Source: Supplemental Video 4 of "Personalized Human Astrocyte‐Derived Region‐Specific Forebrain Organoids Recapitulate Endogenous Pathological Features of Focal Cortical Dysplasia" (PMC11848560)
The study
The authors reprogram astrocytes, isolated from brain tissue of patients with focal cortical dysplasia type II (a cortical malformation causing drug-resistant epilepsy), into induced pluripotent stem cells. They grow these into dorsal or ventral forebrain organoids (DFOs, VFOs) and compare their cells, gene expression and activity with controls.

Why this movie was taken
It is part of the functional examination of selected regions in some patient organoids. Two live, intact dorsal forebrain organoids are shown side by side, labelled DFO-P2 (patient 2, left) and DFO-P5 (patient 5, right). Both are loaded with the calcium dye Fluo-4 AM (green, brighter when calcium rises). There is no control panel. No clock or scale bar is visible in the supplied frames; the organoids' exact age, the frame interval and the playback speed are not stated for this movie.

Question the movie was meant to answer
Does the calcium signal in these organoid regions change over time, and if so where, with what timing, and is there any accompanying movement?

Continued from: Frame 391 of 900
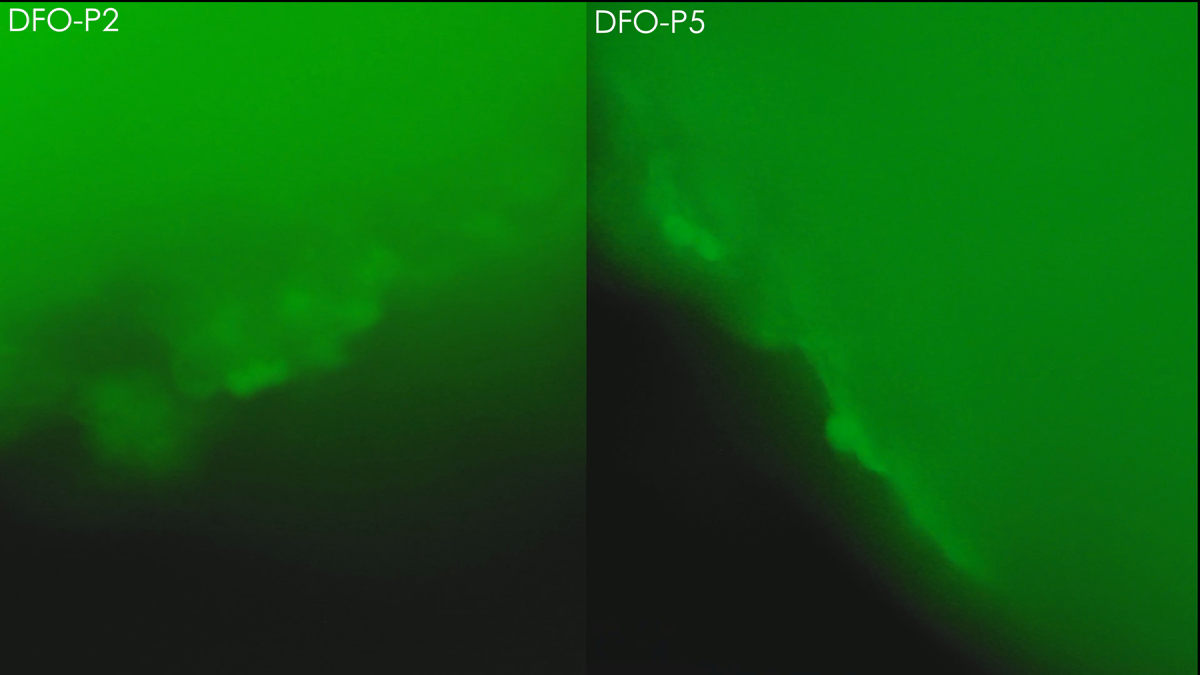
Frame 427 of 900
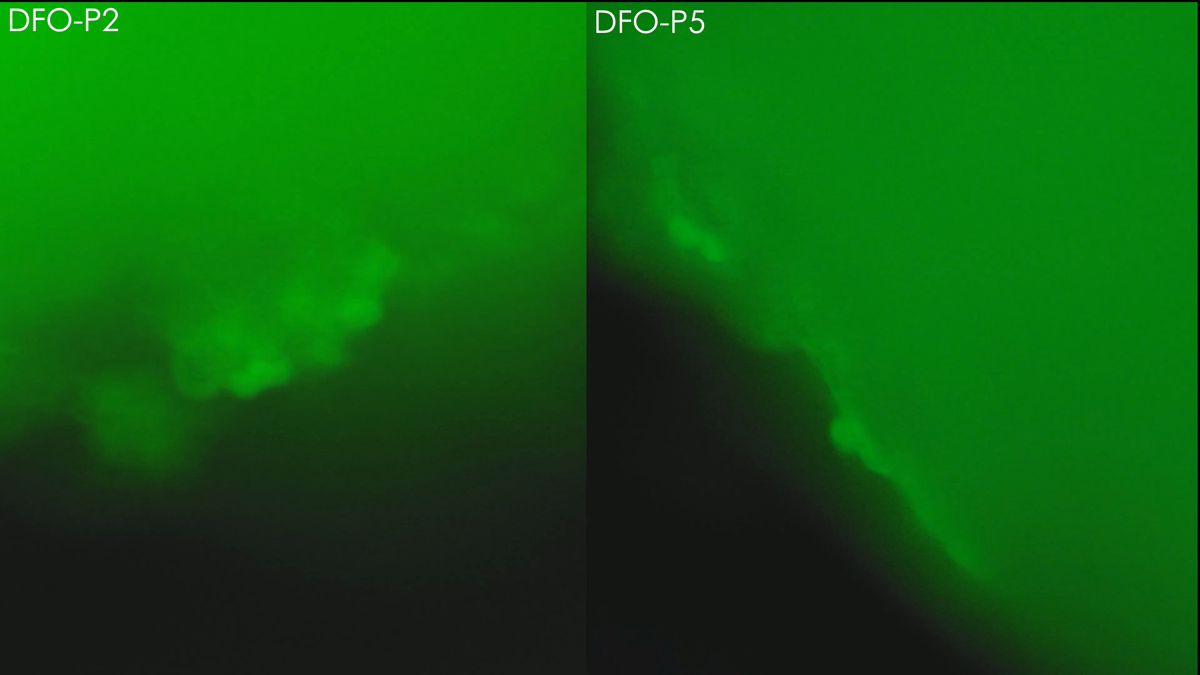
The P2 cluster bursts again after only about 52 frames, so the two previous gaps near 79 were not the start of steady slowing. Its lobes rest through frame 423, and by 427 all are bright and starting to slide toward the far end, while the blurred neighbour stays flat. Gaps that shorten again suggest a variable or sometimes failing trigger acting on cells that can still respond fully. Before this, the end lobe brightens weakly alone near 407. Near 399 the cluster and its neighbour are tugged inward together without a burst, about 48 frames after a similar pull near 351, so the source of that pull has its own rhythm.

The P5 rim clears its event by about 405, rests, and fires again at full size near 422, a gap of 32 frames. At 427 it is already decaying, and its single body, which moved toward the paired bodies at 425, has returned while calcium is still raised. This again puts relaxation ahead of full calcium clearance. The two organoids are separate, so firing close together is coincidence.

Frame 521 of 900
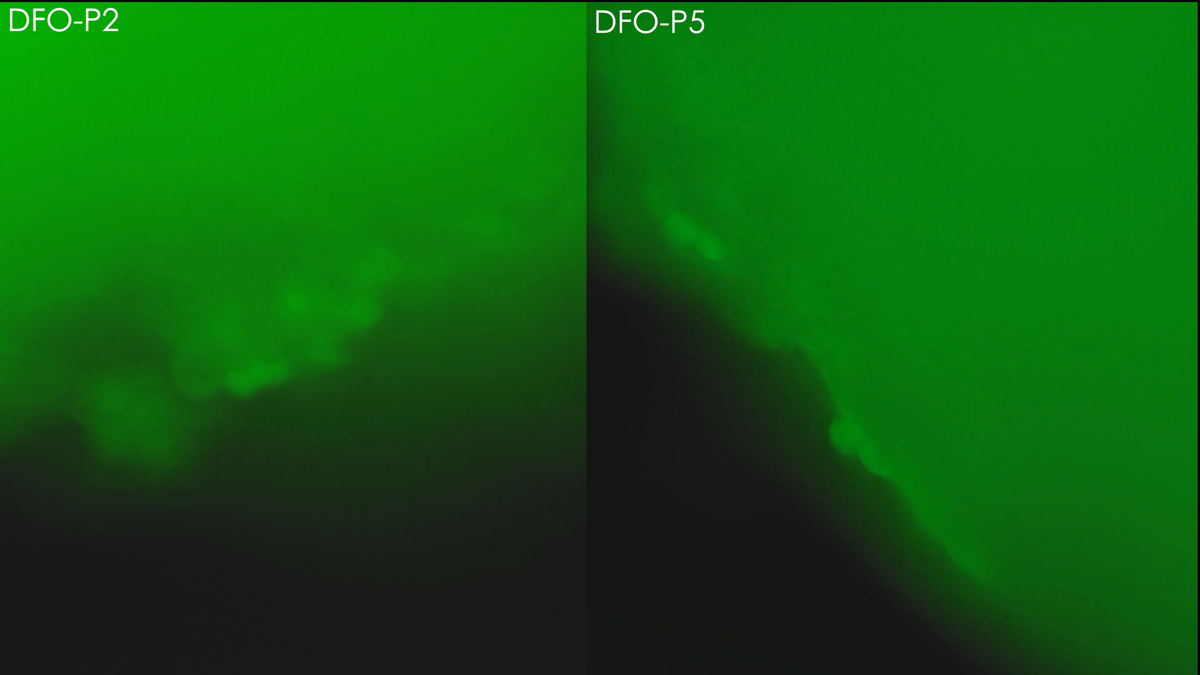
The P2 cluster again fires as a group after a long rest. Its burst from 426 peaks near 430 and has mostly cleared by 443; no further burst occurs until about 503, when all lobes brighten together, peak at 505–507 and nearly recover by 521. The gap of 77 frames follows one of 52, so long and short rests now mix. Both bursts carry the lobes toward the far end and back. The blurred neighbour stays flat, so the coupled group has kept its boundary. The compact spot follows the bursts and decays normally, so its prolonged signal near 247 is only occasional.

Near 451 the whole cluster and the neighbour are pulled inward without a burst, again roughly 52 frames after the last such pull. The end lobe brightens weakly alone near 458.

The P5 rim fires at full size near 457 and 490, gaps of 35 and 32 frames, now slightly slower than the 26–30 at the start. Its single body moves toward the paired bodies in both and returns. By 521 tissue beside the paired bodies turns mottled, perhaps as the next event begins.

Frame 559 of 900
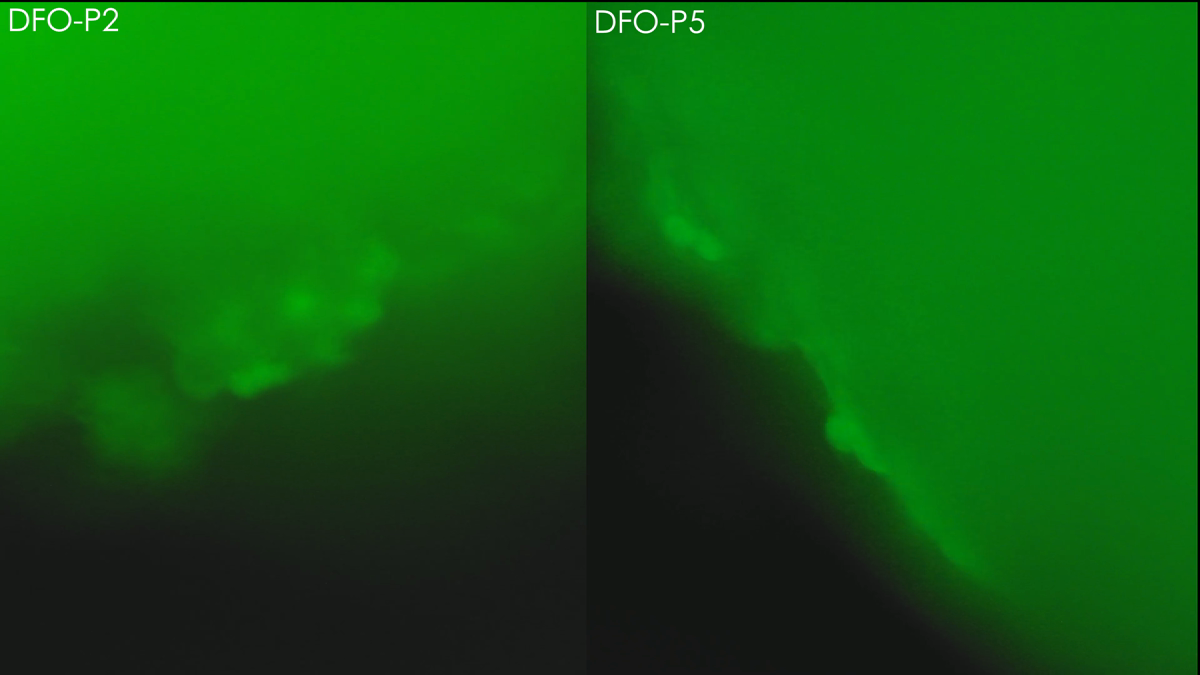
The P2 cluster fires again after only about 46 frames. Its lobes begin to brighten near 549, peak by 553 and are falling by 559. They slide toward the far end, furthest at 555, whereas the blurred neighbour stays flat and moves only about a tenth as far, so stage drift cannot explain the shift and contraction within the cluster is likely. The end lobe brightens for several frames before the others, from about 541. The compact spot holds its signal while nearby lobes dim, so its cells may be clearing calcium more slowly or starting another prolonged release.

The mottling at 521 was the start of a P5 event: the whole rim fires from 522, peaks at 523 and has largely cleared by 535. The next follows at 558, after 36 frames, the longest gap so far, and is at its height at 559. The two are equal in size and extent. P5's spacing has therefore lengthened gradually from 27 to 36 frames while each response stayed full, which points to a slowing trigger rather than failing cells. The single body shifts toward the paired bodies in both events.

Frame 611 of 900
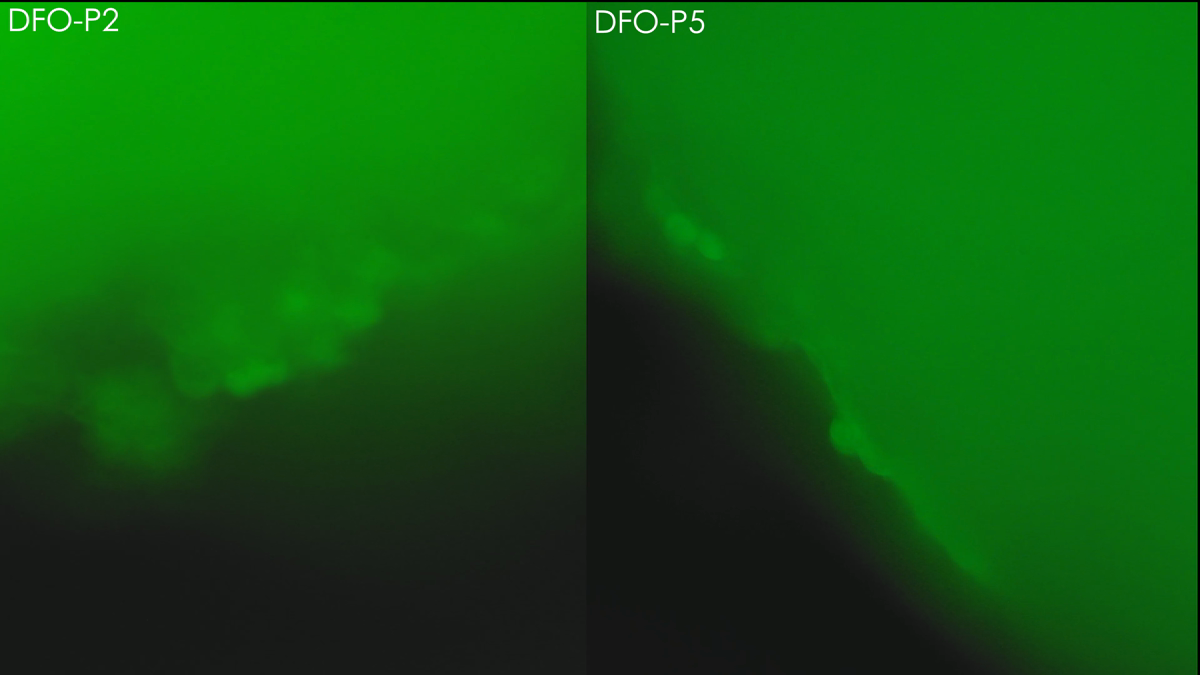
The P5 rim clears its calcium by about frame 572 and then shows no event through 611, its longest quiet stretch so far at 53 frames. The expected events near 590 did not occur, so the rhythm has broken from its slow drift of 27 to 36 frames. As earlier events were equally large and broad, unusually wide recruitment cannot explain the pause; the trigger may have slowed sharply or failed to excite the rim once. The single body is back in place soon after 559 and stays there during the quiet.

The P2 lobes also rest after their burst, but the compact spot stays near its burst level until about 563 and then fades over some 40 frames. This resembles its prolonged signal near 247, though it does not climb above its burst level, so slow clearance explains it as well as extended store release or firing. The end lobe brightens weakly alone near 577. Near 600 the cluster and the flat, blurred neighbour are pulled inward together with no burst in either, continuing the separate mechanical rhythm seen before.

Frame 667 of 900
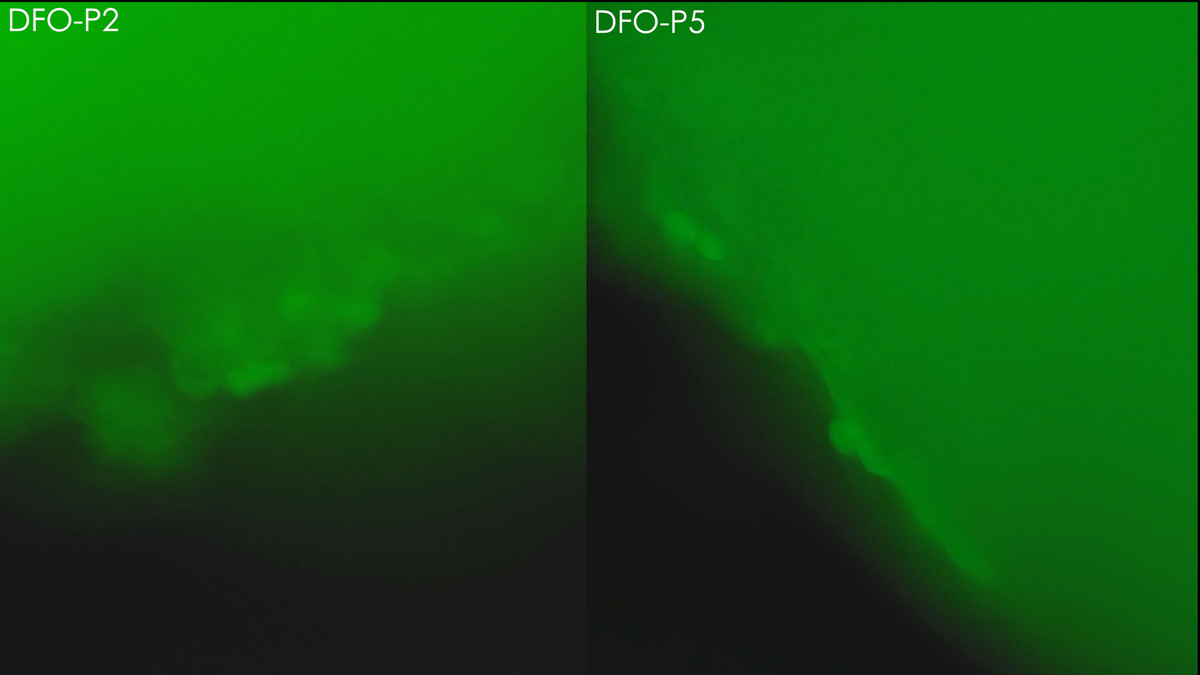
The P5 rim ends its quiet stretch near frame 612 with a full event: the paired bodies, the tissue beside them, the patch inside the rim, the single body and the margin beyond all brighten together and clear by about 627. It comes 54 frames after the last, about twice the 27 frames of the movie's beginning, and is no larger than before despite the longer rest. The single body shifts toward the paired bodies as usual. By 667 the rim tissue turns mottled and slightly brighter, so another event may be starting.

The P2 cluster fires as a group again after about 86 frames, its longest gap, with no burst in between. Its lobes begin at 636, peak at 639 and are back near baseline by 652, the far-end lobe again clearing late. They slide toward the far end by 643 and return, as in every burst. The compact spot joins the burst but clears with its neighbours, so permanently slow removal is a poor explanation for its earlier prolonged signals; occasional extra store release or firing fits better. The blurred neighbour stays flat.

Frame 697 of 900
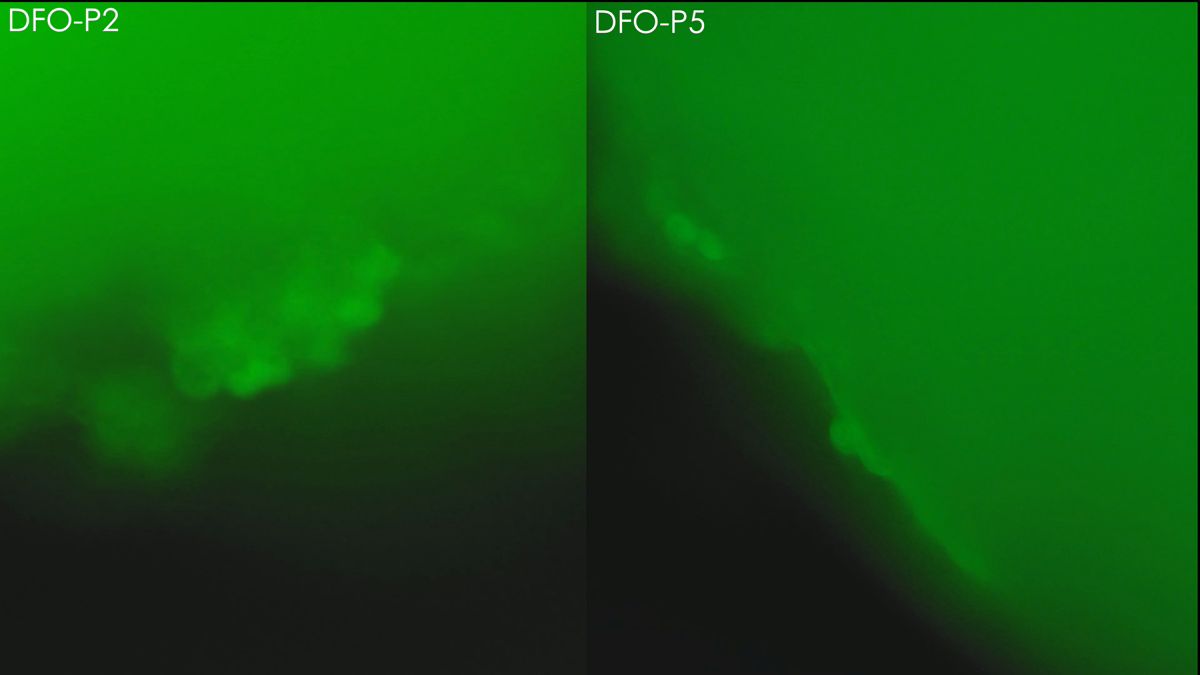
The P5 mottling at 667 was the start of a full event: the whole rim fires at 668, peaks by 671 and clears by about 683. It comes 56 frames after the one at 612, so P5 has settled on a spacing about twice its original one. The single body moves toward the paired bodies by its usual amount and returns, so movement again accompanies the calcium.

The P2 cluster fires as a group again, about 60 frames after its burst at 636. Its lobes stay at rest through frame 695, then all brighten by 697, including the far-end lobe, and begin to move. No wave is seen crossing the cluster, so fast electrical coupling or synaptic recruitment fits better than slow store release spreading from cell to cell, though a quick wave could pass between frames. The blurred neighbour stays flat. The compact spot rests until the burst and joins it, so it needs no calcium rise of its own beforehand.

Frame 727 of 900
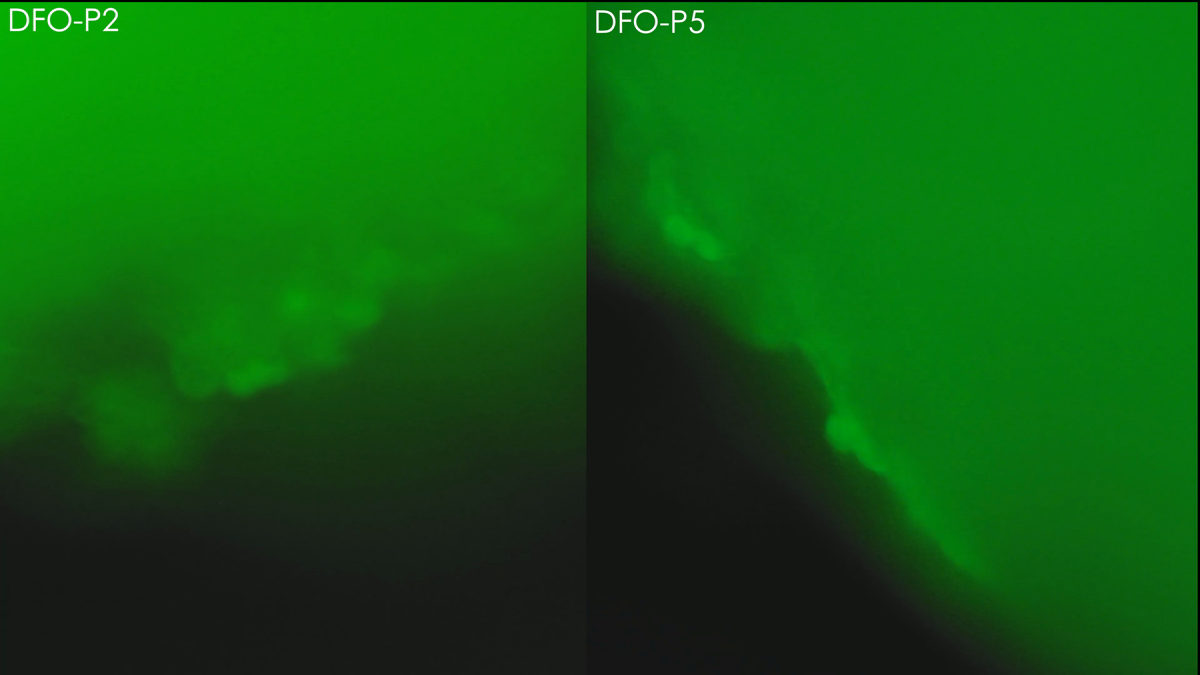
The P5 rim fires its whole population again after a long rest. It stays quiet through frame 724, then by 727 the paired bodies, the tissue beside them, the patch inside the rim, the single body and the margin beyond it are all bright. This comes 58 frames after the event at 668, so the slower rhythm continues, with a response of unchanged size.

The single body and the margin beyond it shift along the rim toward the paired bodies, which move much less. A whole-field drift should carry both equally, so the tissue between them shortens, by roughly 2% of its length, and local contraction is the likely cause.

The P2 cluster peaks at 699 and is near baseline by 713. Its lobes slide toward the far end, furthest near 703, and return, dragging the flat, blurred neighbour with them more than usual. The compact spot is slow again: it stays near its burst level until about 709, while its neighbours clear, and is still slightly raised at 727. Its prolonged signals therefore recur after some bursts but not others.

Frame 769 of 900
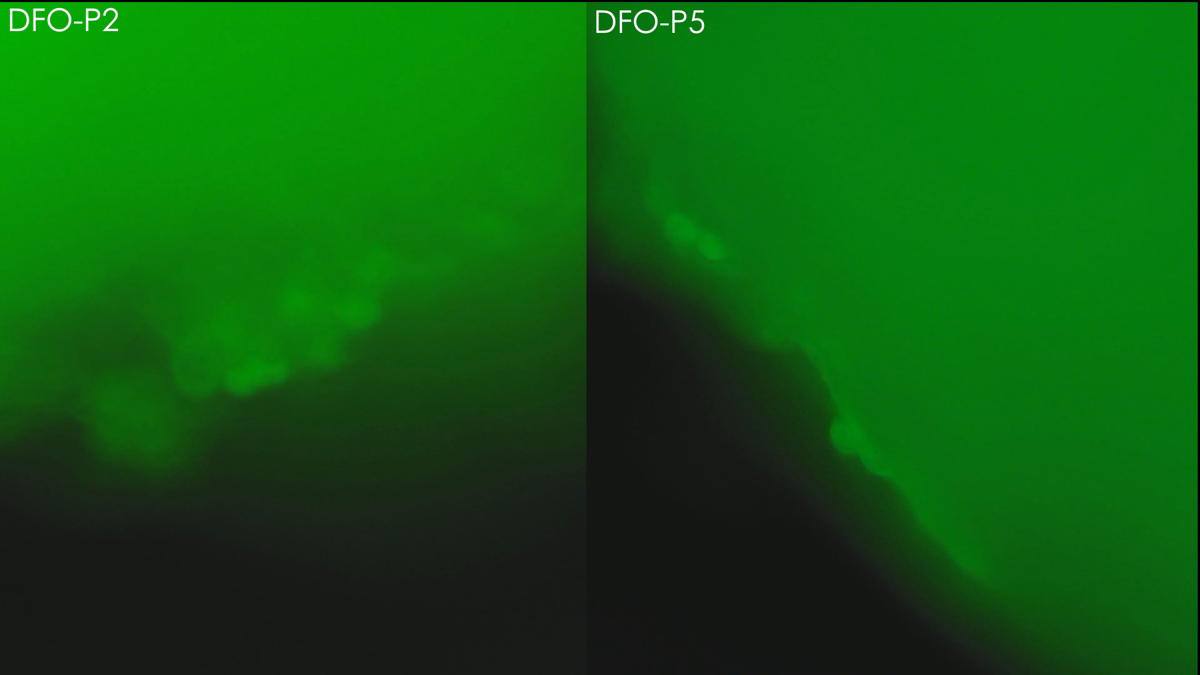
The P5 rim clears its calcium and then rests. All its regions have dimmed mostly by frame 741, and no further event follows by 769, 43 frames after the last began. This is longer than any gap before 559 and fits the slower spacing of 54–58 frames.

The single body is back in place by about 731, before its calcium has cleared, and the paired bodies then swing briefly toward it, as if the stretch of rim between them were recoiling. This reverses the displacement seen at 727 and fits relaxation after a local contraction, though the force-generating cells remain unidentified.

The P2 cluster shows no burst through 769, about 73 frames after the last. Its end lobe beside the blurred neighbour brightens by itself from about 761, while the far-end lobe is barely above rest and the compact spot has completed its slow decline. Near 765 the cluster and the blurred neighbour are pulled inward together. The end lobe may be about to recruit the rest, but it has often brightened alone before without doing so.

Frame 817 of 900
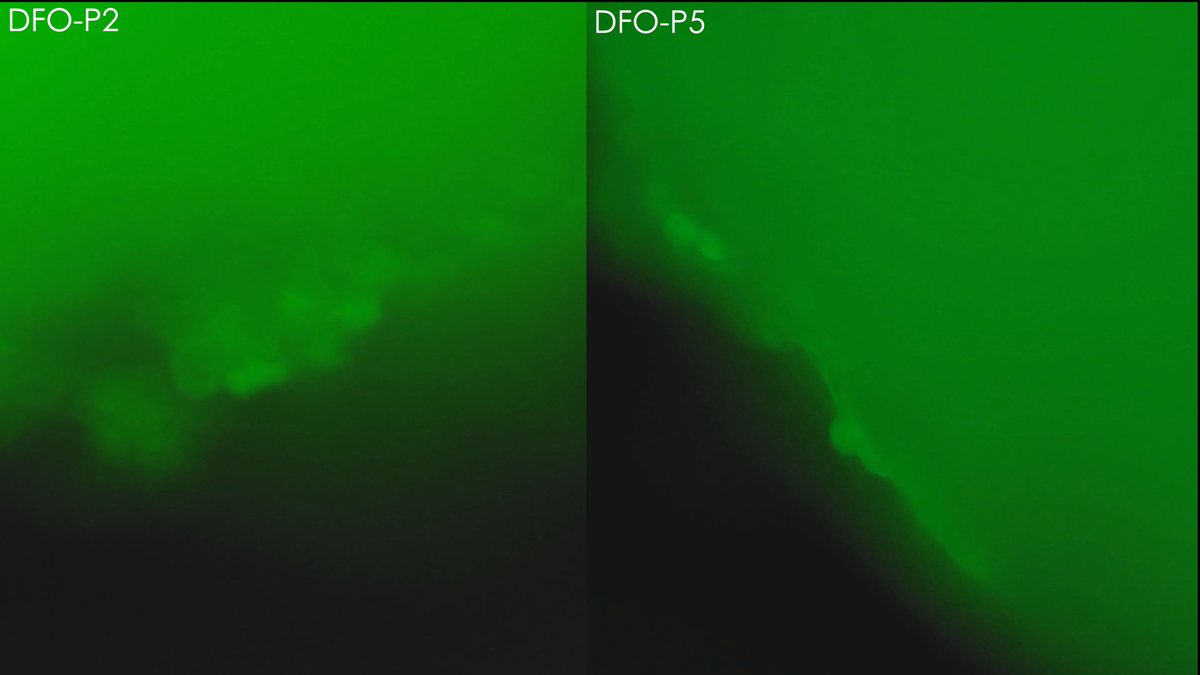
The P2 cluster bursts from about frame 770, 74 frames after its last. Its lobes, including the far-end one, are bright together by 771–775, slide toward the far end and are nearly recovered by 785; they then rest through 817. Only the end lobe was clearly raised just before, so this burst may have started there, although that lobe also brightens without recruiting the cluster. The blurred neighbour stays flat and is only dragged, so the coupled group keeps its boundary.

The P5 rim is still quiet at 777, then fires its whole population from 780, with a peak at 783: the paired bodies, the tissue beside them, the patch inside the rim, the single body and the margin beyond. Calcium is mostly cleared by 793. The event comes 54 frames after 726, so the slower rhythm holds, and its size matches the events that came every 27 frames early on. Longer rest thus does not enlarge the response. The single body moves toward the paired bodies by its usual amount, about a seventh of its width, and is back within a few frames.

